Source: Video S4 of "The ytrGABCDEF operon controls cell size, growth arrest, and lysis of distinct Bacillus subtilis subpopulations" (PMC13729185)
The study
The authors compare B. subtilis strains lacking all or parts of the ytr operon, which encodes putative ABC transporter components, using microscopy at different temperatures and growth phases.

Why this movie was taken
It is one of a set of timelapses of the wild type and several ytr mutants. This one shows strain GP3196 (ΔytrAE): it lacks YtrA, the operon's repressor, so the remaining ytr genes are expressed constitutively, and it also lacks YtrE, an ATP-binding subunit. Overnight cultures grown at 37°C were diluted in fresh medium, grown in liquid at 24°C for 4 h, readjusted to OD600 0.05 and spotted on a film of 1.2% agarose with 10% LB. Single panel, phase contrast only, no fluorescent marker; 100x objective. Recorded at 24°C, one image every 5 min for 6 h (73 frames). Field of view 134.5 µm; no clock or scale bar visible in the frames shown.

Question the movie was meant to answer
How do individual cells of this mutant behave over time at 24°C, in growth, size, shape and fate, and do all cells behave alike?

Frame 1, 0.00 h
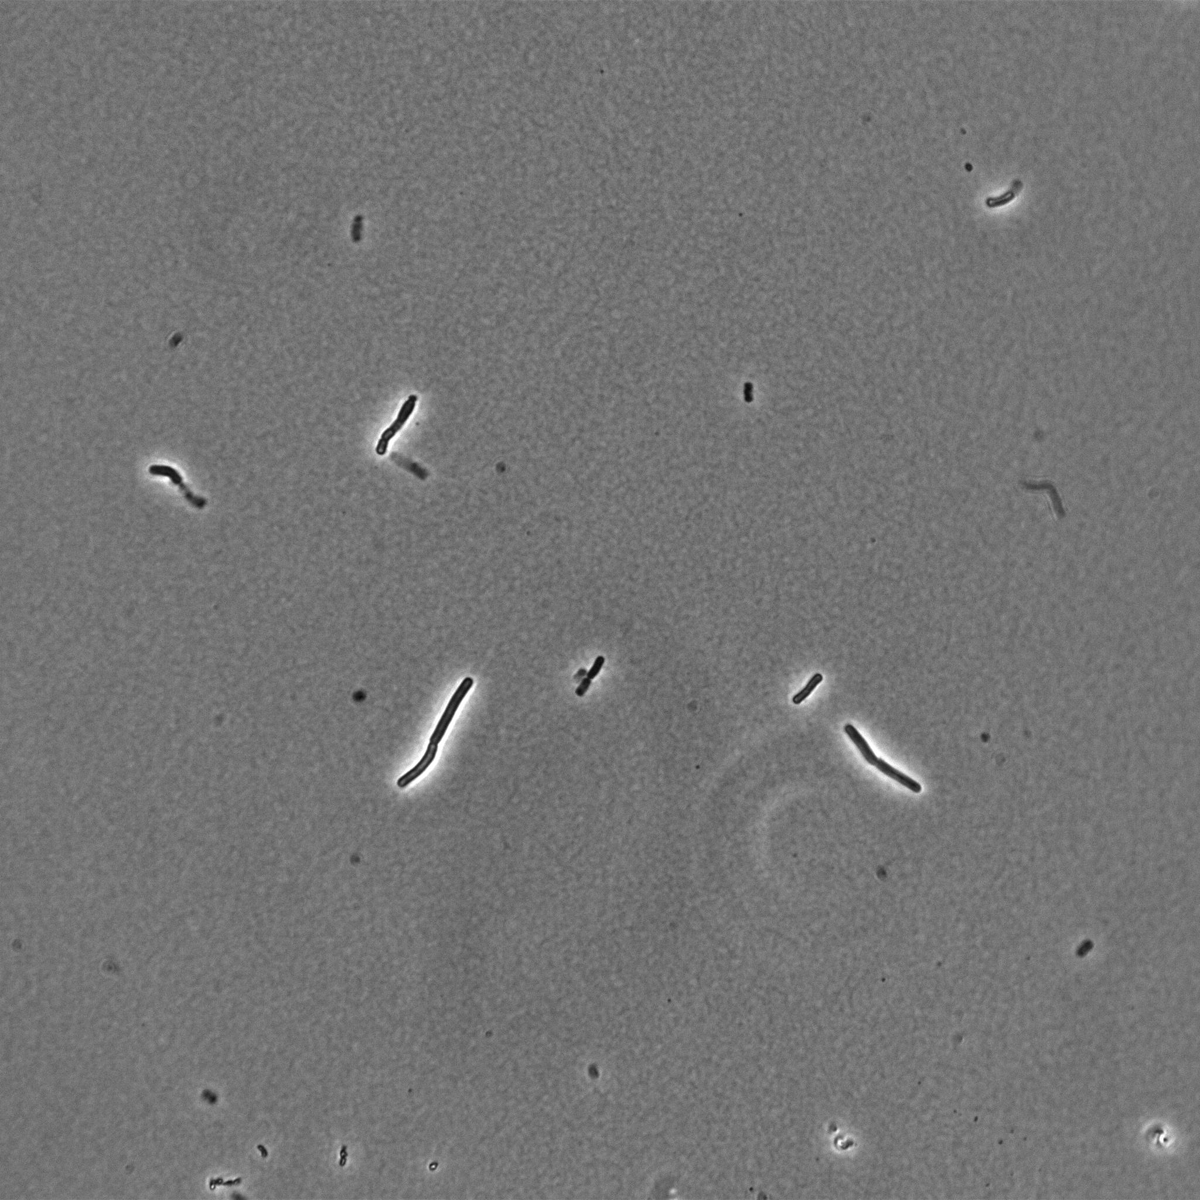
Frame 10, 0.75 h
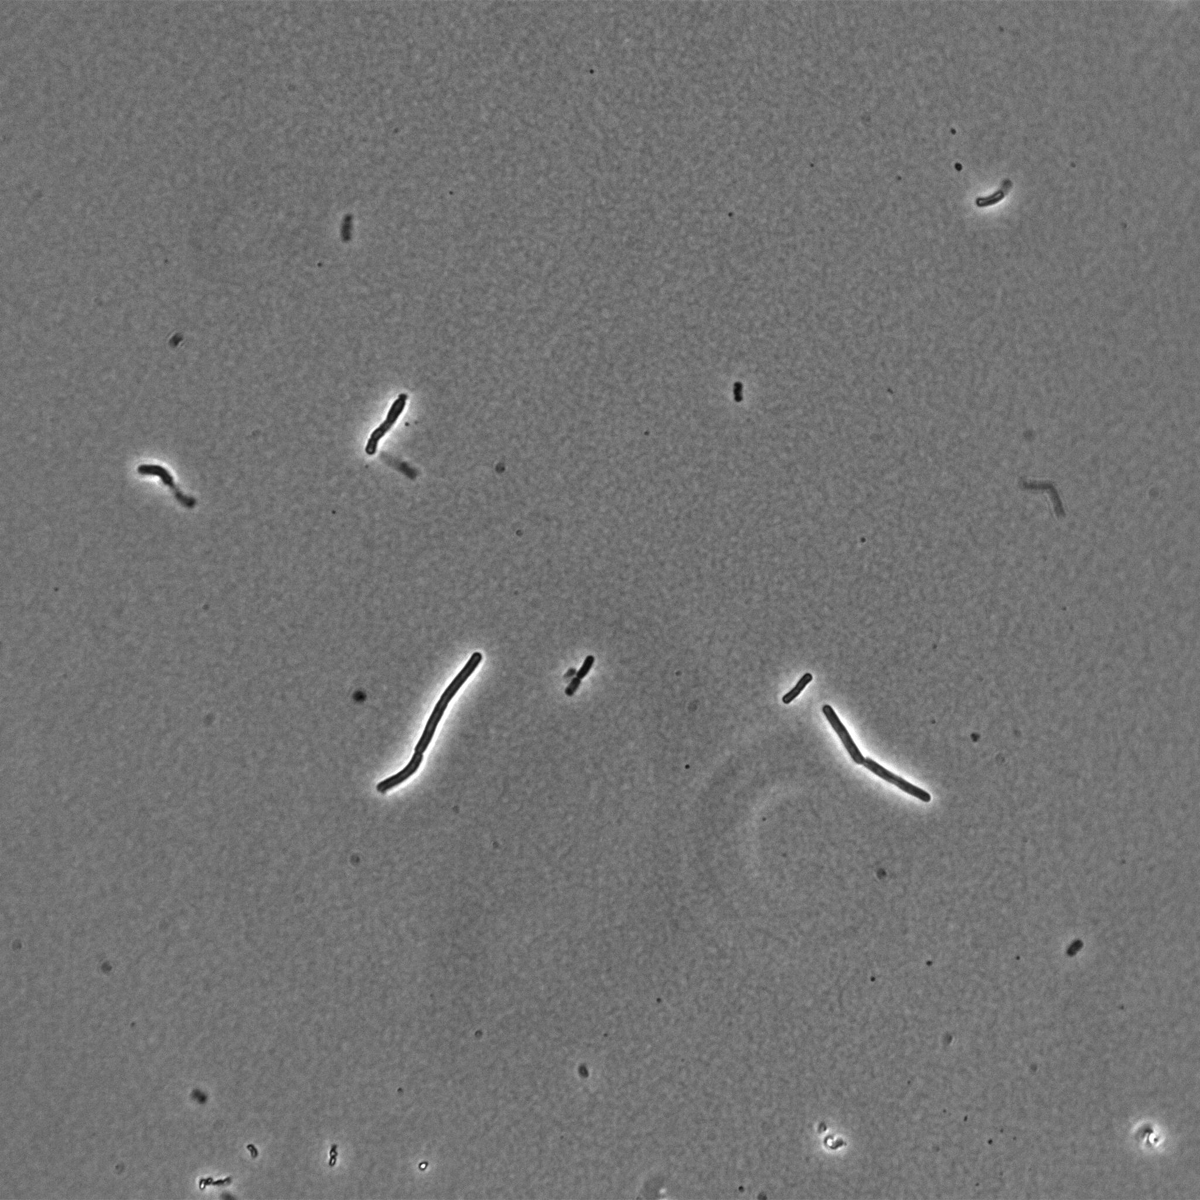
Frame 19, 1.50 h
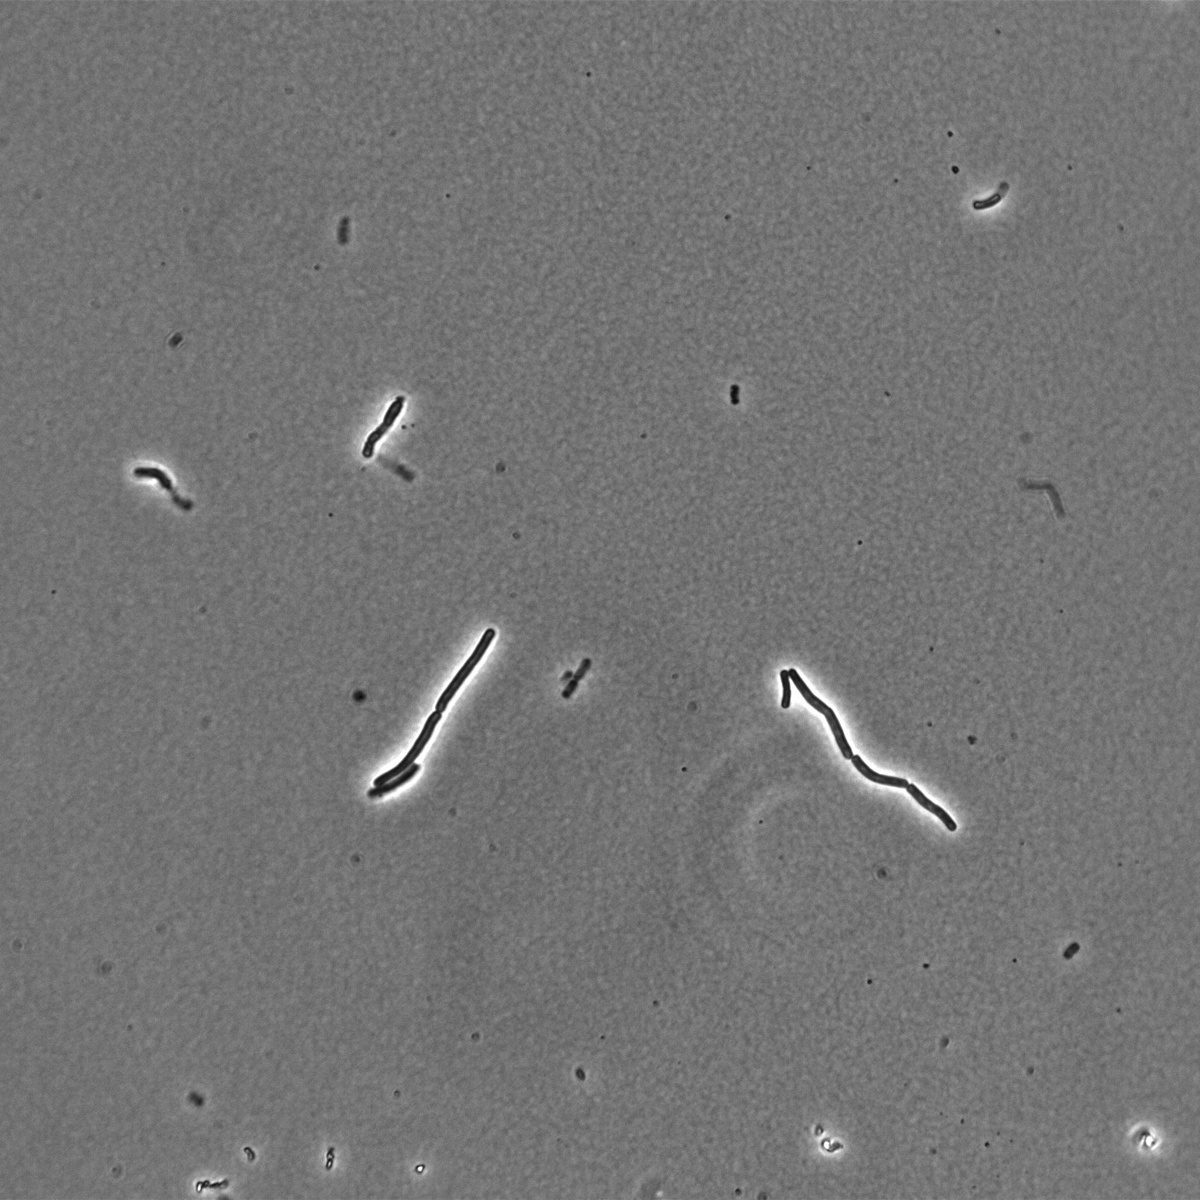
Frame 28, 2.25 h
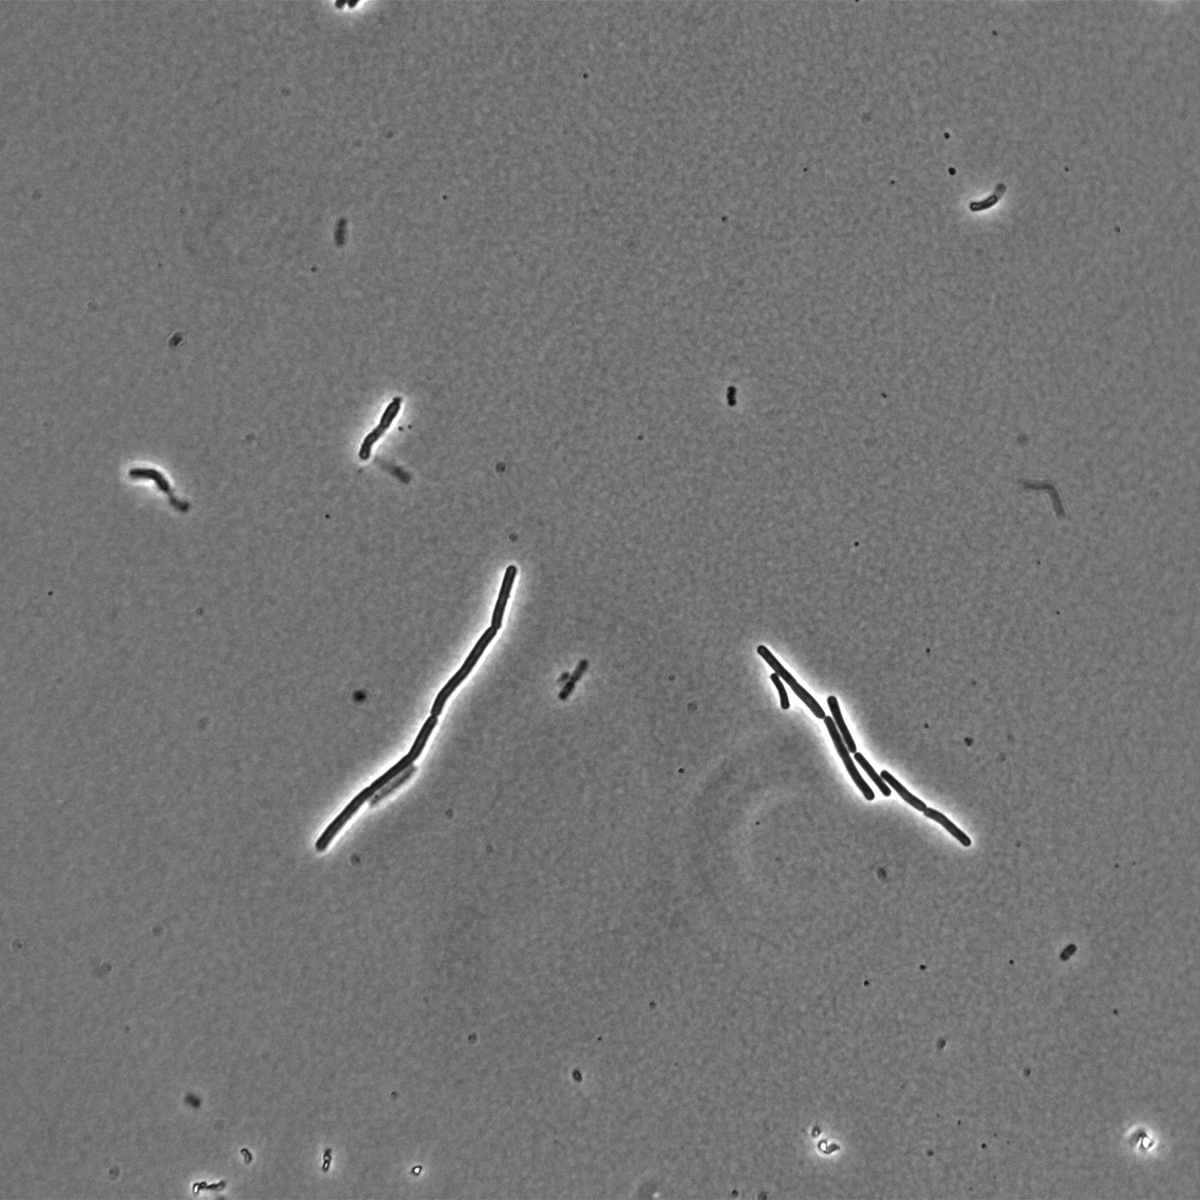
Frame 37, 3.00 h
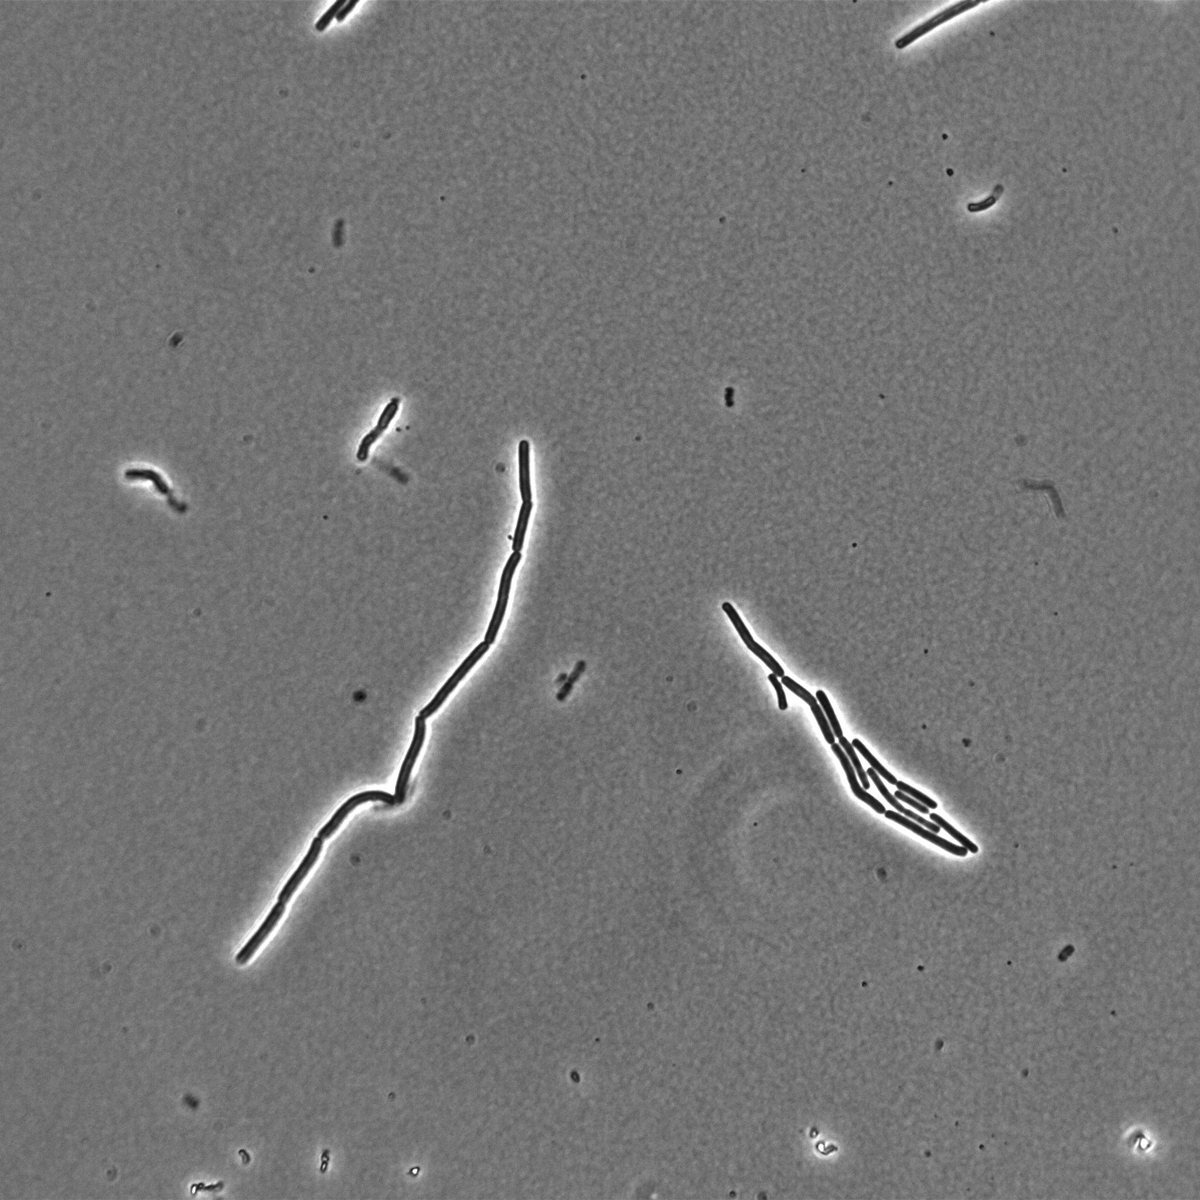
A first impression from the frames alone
Joined partners often have opposite fates. Seen: in the left doublet one sister founds a lineage while its partner stays near 6 µm and becomes a ghost. The bent body has a dark half that later grows and a thin pale half that does not. One short body fades by about 1.00 h while its partner stays darker. One half of the pinched body fails between about 3.08 and 3.42 h while the other keeps its shape. Only the right doublet has two growing sisters. Known: a completed septum isolates cytoplasm, so lysis can stop at the junction. That does not explain why partners differ so often. Inference: divisions before the recording may have handed wall defects, damage or transporter complexes unequally to the two sisters, for instance by pole age. The sample is about five pairs, and some 'pairs' may be chance neighbours.

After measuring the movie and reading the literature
A growing bacterium's joined partner sometimes dies
In two of five joined pairs of this cold-grown Bacillus mutant one partner grew while the other did not, which is no more than chance pairing would give, and the source paper already reports that non-growing cells come from growing siblings.

The claim that joined partners often have opposite fates fails the one test the movie allows, and its proposed cause cannot be tested here. By growth, 2 of 5 named pairs are discordant where random pairing of the same halves expects 2.67; adding a sixth pair the reader missed gives 2 against 2.91. Even the reader's own 4 of 5 would arise by chance about 4 times in 10 (my arithmetic). The sample is too small to exclude a modest effect.

Bacillus subtilis sisters often stay end to end after septation, so a chain can hold cells in different states. One case is clear. In the left doublet the lower sister stays at 6.0-6.2 µm while the upper goes from about 8.5 to 15 µm in 55 min, and the arrested sister pales to a ghost over frames 21-28. The bent body has a half that grows slowly, but its partner was already pale at frame 1, so kinship and cause are unseen.

The rest do not fit. The short body that fades at frame 13 has a partner that does not grow either and starts partly pale. The pinched body's surviving half keeps its outline without growing. The right doublet has two growers. The sixth body has two non-growing halves. A pale angular body is a fixed optical mark, seen also in two other movies and absent in three.

A growing and non-growing pair also occurs in ΔytrA and in the whole-operon deletion, but not in about three wild-type pairs; these numbers do not separate strains. The deletion has no Ytr proteins to share out, so unequal sharing of Ytr complexes is not required there. By eye no new ghost arose in the imaged central lineages, consistent with, but not proving, arrest set before recording. Against a simple 'small cell' reading, the left arrested sister is about 6 µm long, and some halves fail only during the movie.

The source paper already states that small cells originate from growing siblings, do not grow, and lyse in double and triple mutants. Fig. S11D shows what by shape are these same short bodies, and S11E a sibling pair in the deletion. It leaves the origin of heterogeneity open. What remains new is only a pair count that shows nothing beyond chance. Deciding on inheritance would need filmed births, pole tracking and many pairs.

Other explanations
1) Systematic unequal inheritance (pole age, wall defects, transporter complexes). For: in the left doublet fate splits at the septum. Against: 2 of 5 discordant where 2.67 are expected; no new ghost seen in the central lineages; a discordant pair in the whole-operon deletion, which has no Ytr transporter to share out. This makes Ytr sharing unnecessary in that strain; it does not exclude damage inheritance. Untested: no poles or proteins tracked. Probability 0.05 as a general rule.
2) Chance contact rather than kinship. For: short bodies include a third ghost and the bent body's pale half was already failed at frame 1. Against: left doublet is collinear with one septum. About 0.3 for any one ghost pair, low for the left doublet.
3) Damage from spotting. For: ghosts at frame 1. Against: few failing cells in wild type treated alike; failures here as late as 3.4 h. 0.1 as main cause.
4) Optics or focus. Against for the left doublet: lengths measured and neighbours stay sharp. True for the fixed angular mark.

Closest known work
PMC13729185 (source, opened, checks, Fig. S11 viewed) is the nearest: same phenomenon, non-growing cells from growing siblings with later lysis. What is left as new is only a small pair count (2 of 5), which shows nothing beyond chance. PMC13729164 (companion YtrG paper, opened by keyword): small cells and their lysis; no sister analysis in the passages returned. Not opened, abstracts only: PMC546039 (E. coli ageing and death), PMC11578582 and PMC6137065 (E. coli old and new daughters): unequal daughters, other species, growth rate rather than lysis. Search a check returned no test of partitioning in ytr mutants.

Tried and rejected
Angular body at (1048,493) as a ghost pair: rejected as a fixed mark, though found in only 2 of 5 other movies. Short and pinched bodies as growing-versus-dead: rejected, by eye for the non-growing halves. Drift-corrected traces of the fixed mark are invalid. Top-right dense half: area rose 2.46 to 2.77 µm2 and it darkened 62 to 80 while length stayed 3.67 µm, taken as a contrast change, not growth; its frame 73 size is a segmentation failure. The 'single short 14' trace is contaminated by a growing neighbour. The length method found the visible growth of the left sister, so its flat partner is a valid negative. Exact lineage counts were not made.

